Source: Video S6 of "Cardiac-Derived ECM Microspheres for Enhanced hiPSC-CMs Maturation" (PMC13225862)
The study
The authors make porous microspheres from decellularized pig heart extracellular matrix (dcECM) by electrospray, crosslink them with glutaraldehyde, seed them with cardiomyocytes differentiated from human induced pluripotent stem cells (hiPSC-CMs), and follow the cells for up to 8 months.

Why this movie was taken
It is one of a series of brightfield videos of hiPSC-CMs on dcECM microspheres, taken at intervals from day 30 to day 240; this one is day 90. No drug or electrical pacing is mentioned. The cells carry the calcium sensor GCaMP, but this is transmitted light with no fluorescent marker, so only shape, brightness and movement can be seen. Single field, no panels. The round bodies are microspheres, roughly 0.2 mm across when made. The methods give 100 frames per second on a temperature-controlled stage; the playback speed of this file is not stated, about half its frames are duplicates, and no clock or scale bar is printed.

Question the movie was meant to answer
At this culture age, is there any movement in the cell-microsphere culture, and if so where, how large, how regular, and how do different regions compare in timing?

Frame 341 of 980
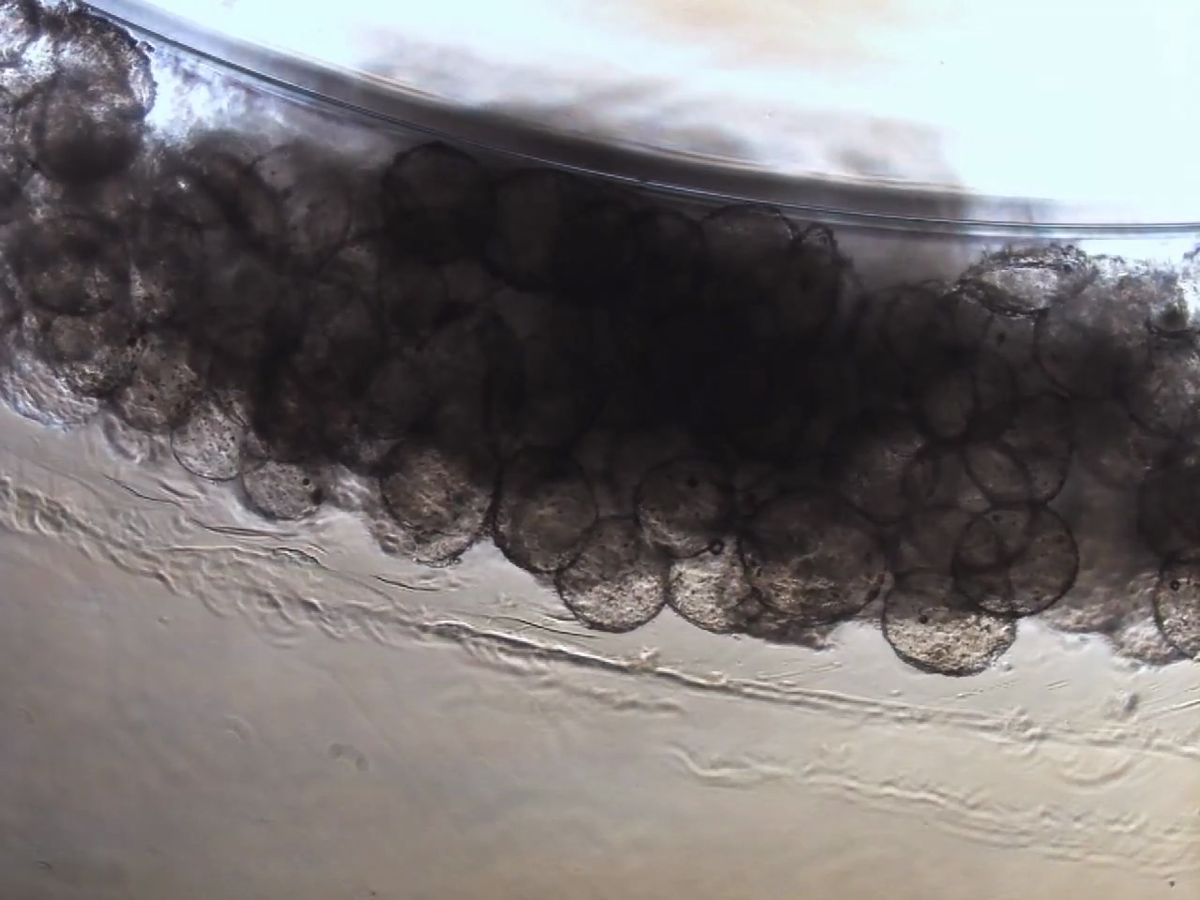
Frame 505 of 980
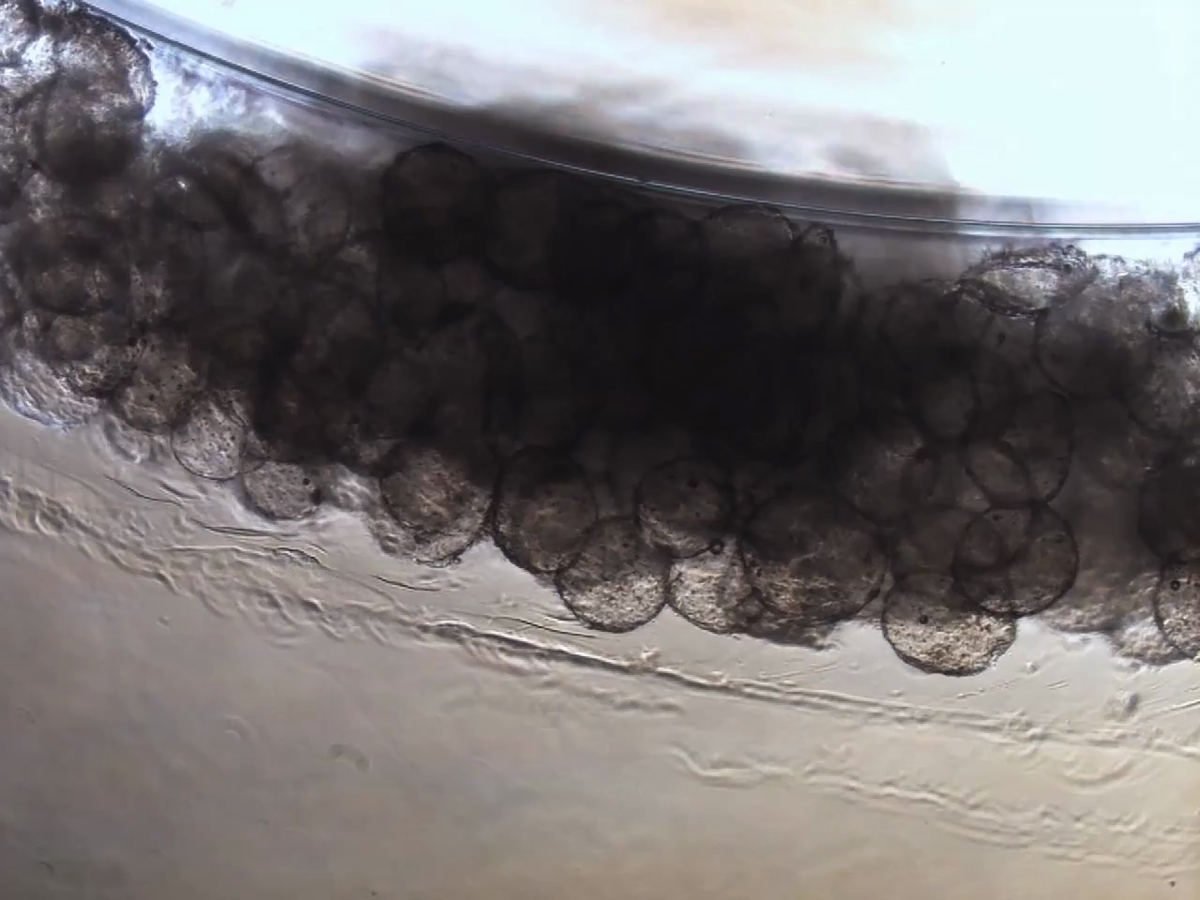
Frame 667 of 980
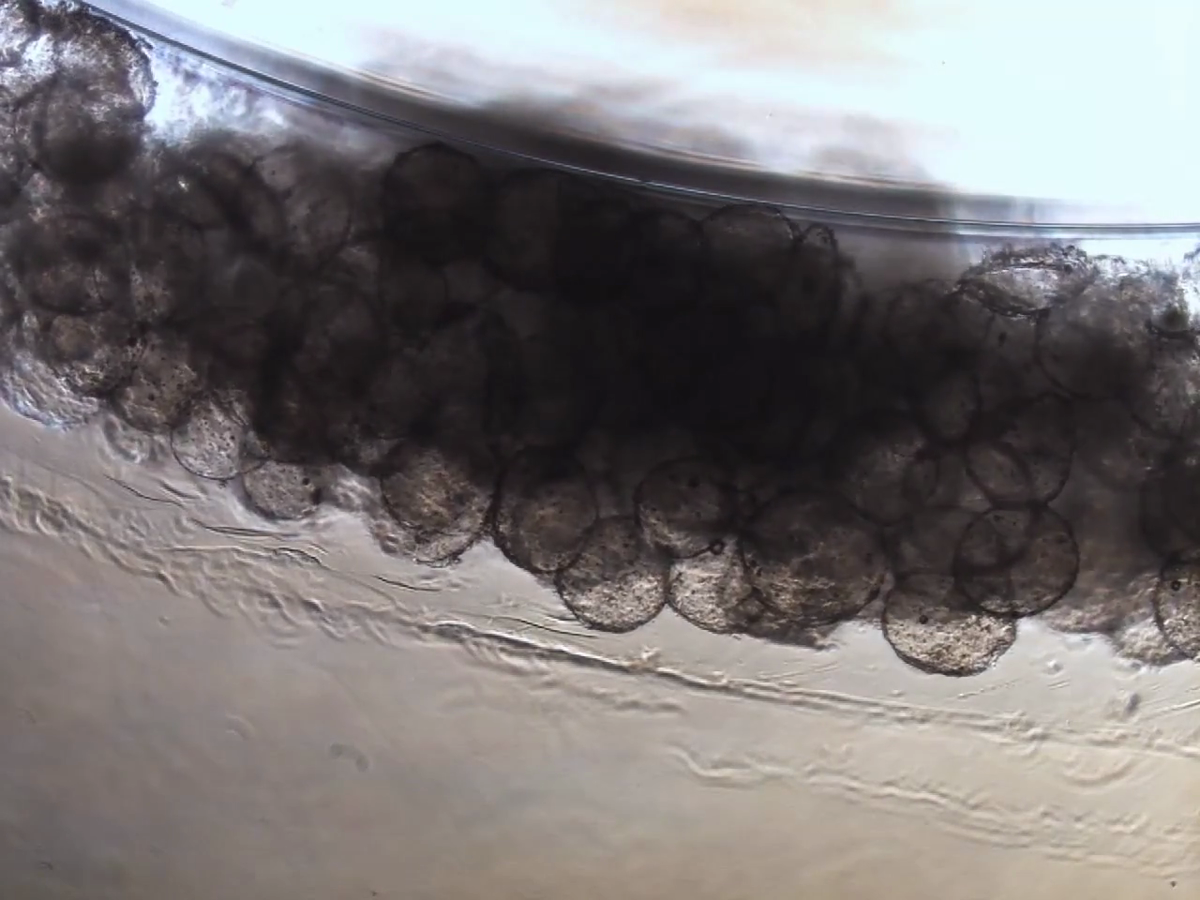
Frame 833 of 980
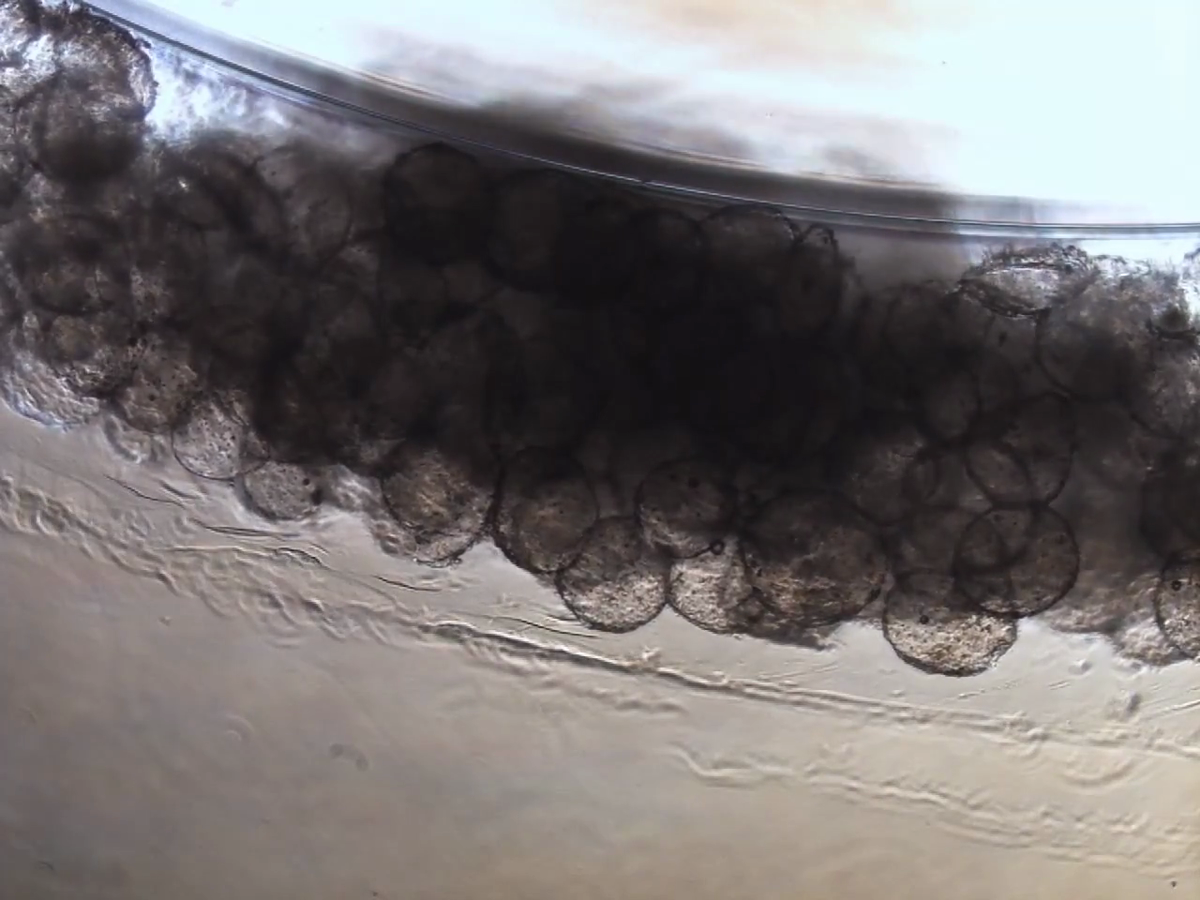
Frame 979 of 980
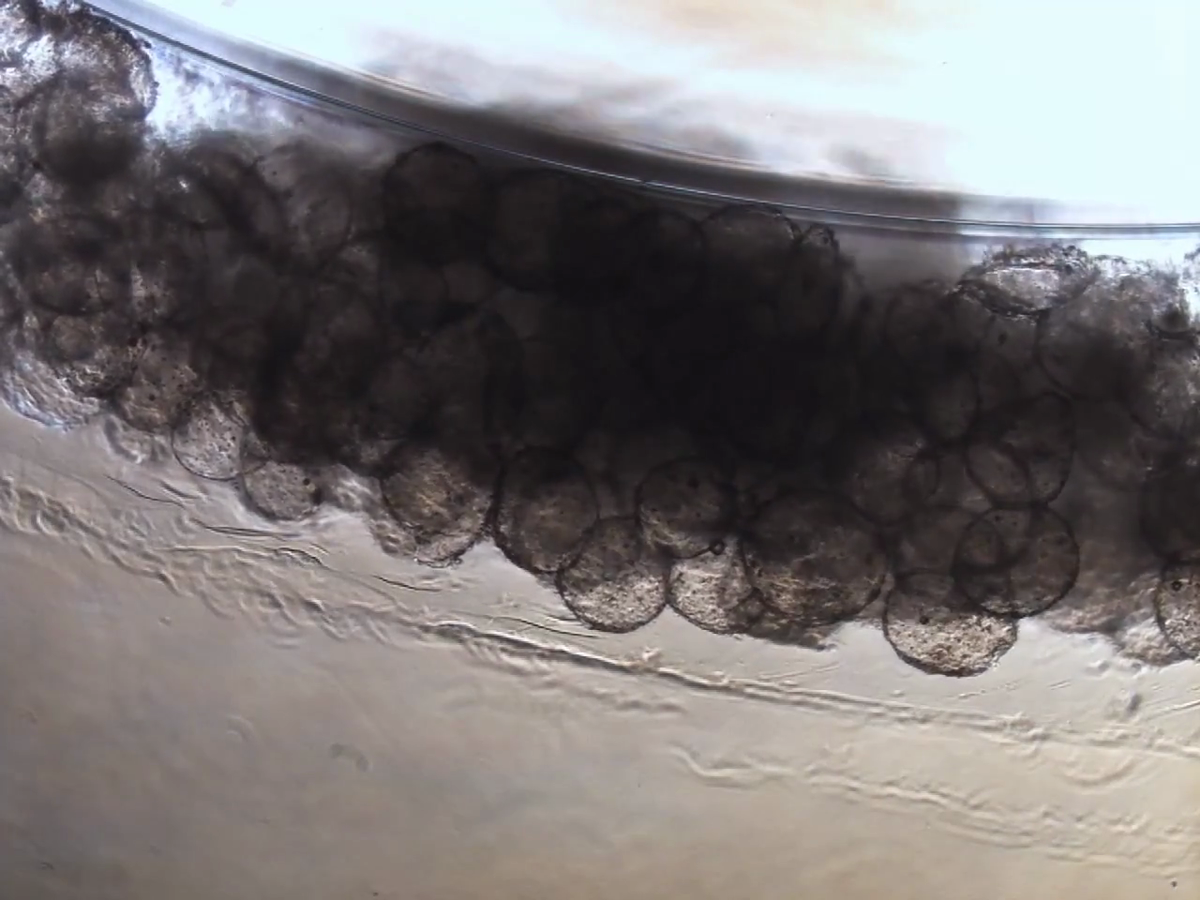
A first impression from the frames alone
The same spheres are pulled first toward the cluster, then the opposite way, within one beat. Seen (notes on frames 331-333, 661-663, 975-977): these spheres edge about 1-2% of a diameter toward the cluster, then swing the other way by up to about 4% while the cluster is still pulled in. Inference: a passive elastic band tugged from one place should move out and back along one path, so a repeatable reversal suggests at least two contractile regions that fire in sequence and briefly compete for the spheres between them. Early-activated muscle stretching its later-activated neighbour is known from dyssynchronous hearts. If the same holds here, cells in the middle are stretched on every beat, which could affect long-term maturation on this scaffold.

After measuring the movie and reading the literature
Edge beads reverse direction within each heartbeat
In one 90-day culture of human heart cells on tiny matrix beads, three of the tracked beads move a few micrometres toward a strongly moving neighbour cluster and then the opposite way within the same beat, probably because parts of the clump shorten at slightly different times.

First, what could not be tested: no calcium, voltage, cutting or full-rate video is available, so the cause of the motion is inferred. And one test went against the reader: the second, opposite move is not a local pull on these beads.

A band of matrix beads carrying human heart cells at day 90 beats about 130 times in the file. A cluster at the right swings about 13 px left. In 3 of 14 tracked patches, margin beads next to it step toward the cluster and then go the other way while it is still displaced.

That is real. At 331-333, 661-663 and 975-977 all three beads change sign. With only about 3.8 distinct frames per beat, I tested order without folding: a toward-frame is directly followed by an away-frame in 42/106, 34/48 and 25/39 cases, and directly preceded by one in 0 of 193. Substrate motion is 0.02 px. Folding on the cluster's own motion gives +2.4 then -1.7 px for the clearest bead.

The meaning is only partly as proposed. Distances between beads shorten in 9 of 12 pairs, starting beside the cluster and moving left over 0.13-0.2 of a beat; 3 of 13 distinct pairs lengthen before they shorten, one marginally; and more than one time course is needed. This favours at least two regions shortening in order, about 70%. But relative to the inner neighbour all three beads make one out-and-back trip, and the late leftward shift is shared by the left side, the inner row and the far right. So an early local pull is added to a later shift of the whole band, whose source may be outside the field. A single contractor with viscoelastic lag fits the three beads with R2 0.84-0.90 and is not excluded. Bead tilt is also present: apparent area changes by 6-7%.

In other movies the support is partial: a scan flags 3 of 37 patches at day 150 and 6 of 44 faint ones at day 120, 1 of 58 at day 60; day 180 was not testable. In the day-150 movie only 1 of 11 sphere-centred tracks reversed, at another place, and no shuffled control was run.

The paper calls the beating synchronized and reports intensity traces and rate; the reversal was not found there. Pre-stretch of late regions is established in asynchronous hearts (PMC4512705), and ordered or uneven motion and strain in stem-cell heart sheets and bundles. What is left as new is this one instance in bead-packed tissue.

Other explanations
(1) One contractor plus passive viscoelastic lag and outside anchoring (about 23%). For: a fast plus lagged copy of the cluster's motion gives R2 0.84, 0.84, 0.90 for M3, M5, M2 against 0.38, 0.03, 0.02 for an in-phase copy, and 0.90-0.93 for M4, M1, L2; compression by the cluster swinging 13 px could cause part of the L1-L2 shortening. Against: it does not simply give L2-M1 lengthening then shortening, nor M1 moving further left (-3.1 px) than M4 (-2.4), which is nearer the cluster. Not excluded.
(2) Rotation, rolling or tilt as sole cause (about 5%): M3 rotates only about +/-0.3 degrees, M5 -1.5, M2 -1.7, the last two one-way; area change peaks in the toward phase and is near -1% or less in the away phase. A contribution is real.
(3) Drift, shake, duplicated or misordered frames (under 2%): substrate 0.02 px, rim 0.08 px, no reverse-order pair in 193 toward-frames.
(4) Late source outside the left edge of the field: compatible with the best explanation; it moves the second source, and cannot be tested here.

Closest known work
Nearest: PMC4512705 (passages opened): in asynchronous dog and human ventricles late-activated regions are pre-stretched by early ones, then shorten; early regions show rebound stretch. Same principle; whole heart with known activation.
PMC7511828 (passages opened): motion vectors in hiPSC-CM sheets; direction depends on activation site, central region 'may be passively stretched'. Nearest in cell type; monolayer.
PMC6895104 (passages opened): several contraction origins in time order, tensile and compressive strain.
PMC10965069 and PMC13492994 (passages opened): brightfield maps of hiPSC-CM microbundles with heterogeneous, asynchronous strain.
PMC13628578 (passages opened): some hiPSC-CM chips synchronous, others with a slow wave.
Left as new: only the instance, within-beat reversal of 3 beads in a bead-packed band. None found in print (searches 20-22, 29, 30, 36, 37).

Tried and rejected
Folding with the reversing spheres in the phase estimate gave spurious dips; replaced by cluster-only phase (residual 2%). Dense flow shows the late band-wide left shift but is unreliable in the black core and the bright area, so gives no numbers. 'Local tug-of-war on these beads' rejected. The first other-movie scan is not specific: on the main movie it also flags L0, L1, L2 (37:1, 35:1, 32:1) and R1 (18:8), where the running-median baseline turns recovery into overshoot; its S5/S7/S8 hits are not counted. It was replaced by a scan requiring both signs while the tissue is active. Sphere-centred S8: 1 of 11 spheres reversed, 9 v 1. A check failed after S5; only its S5 line is used.

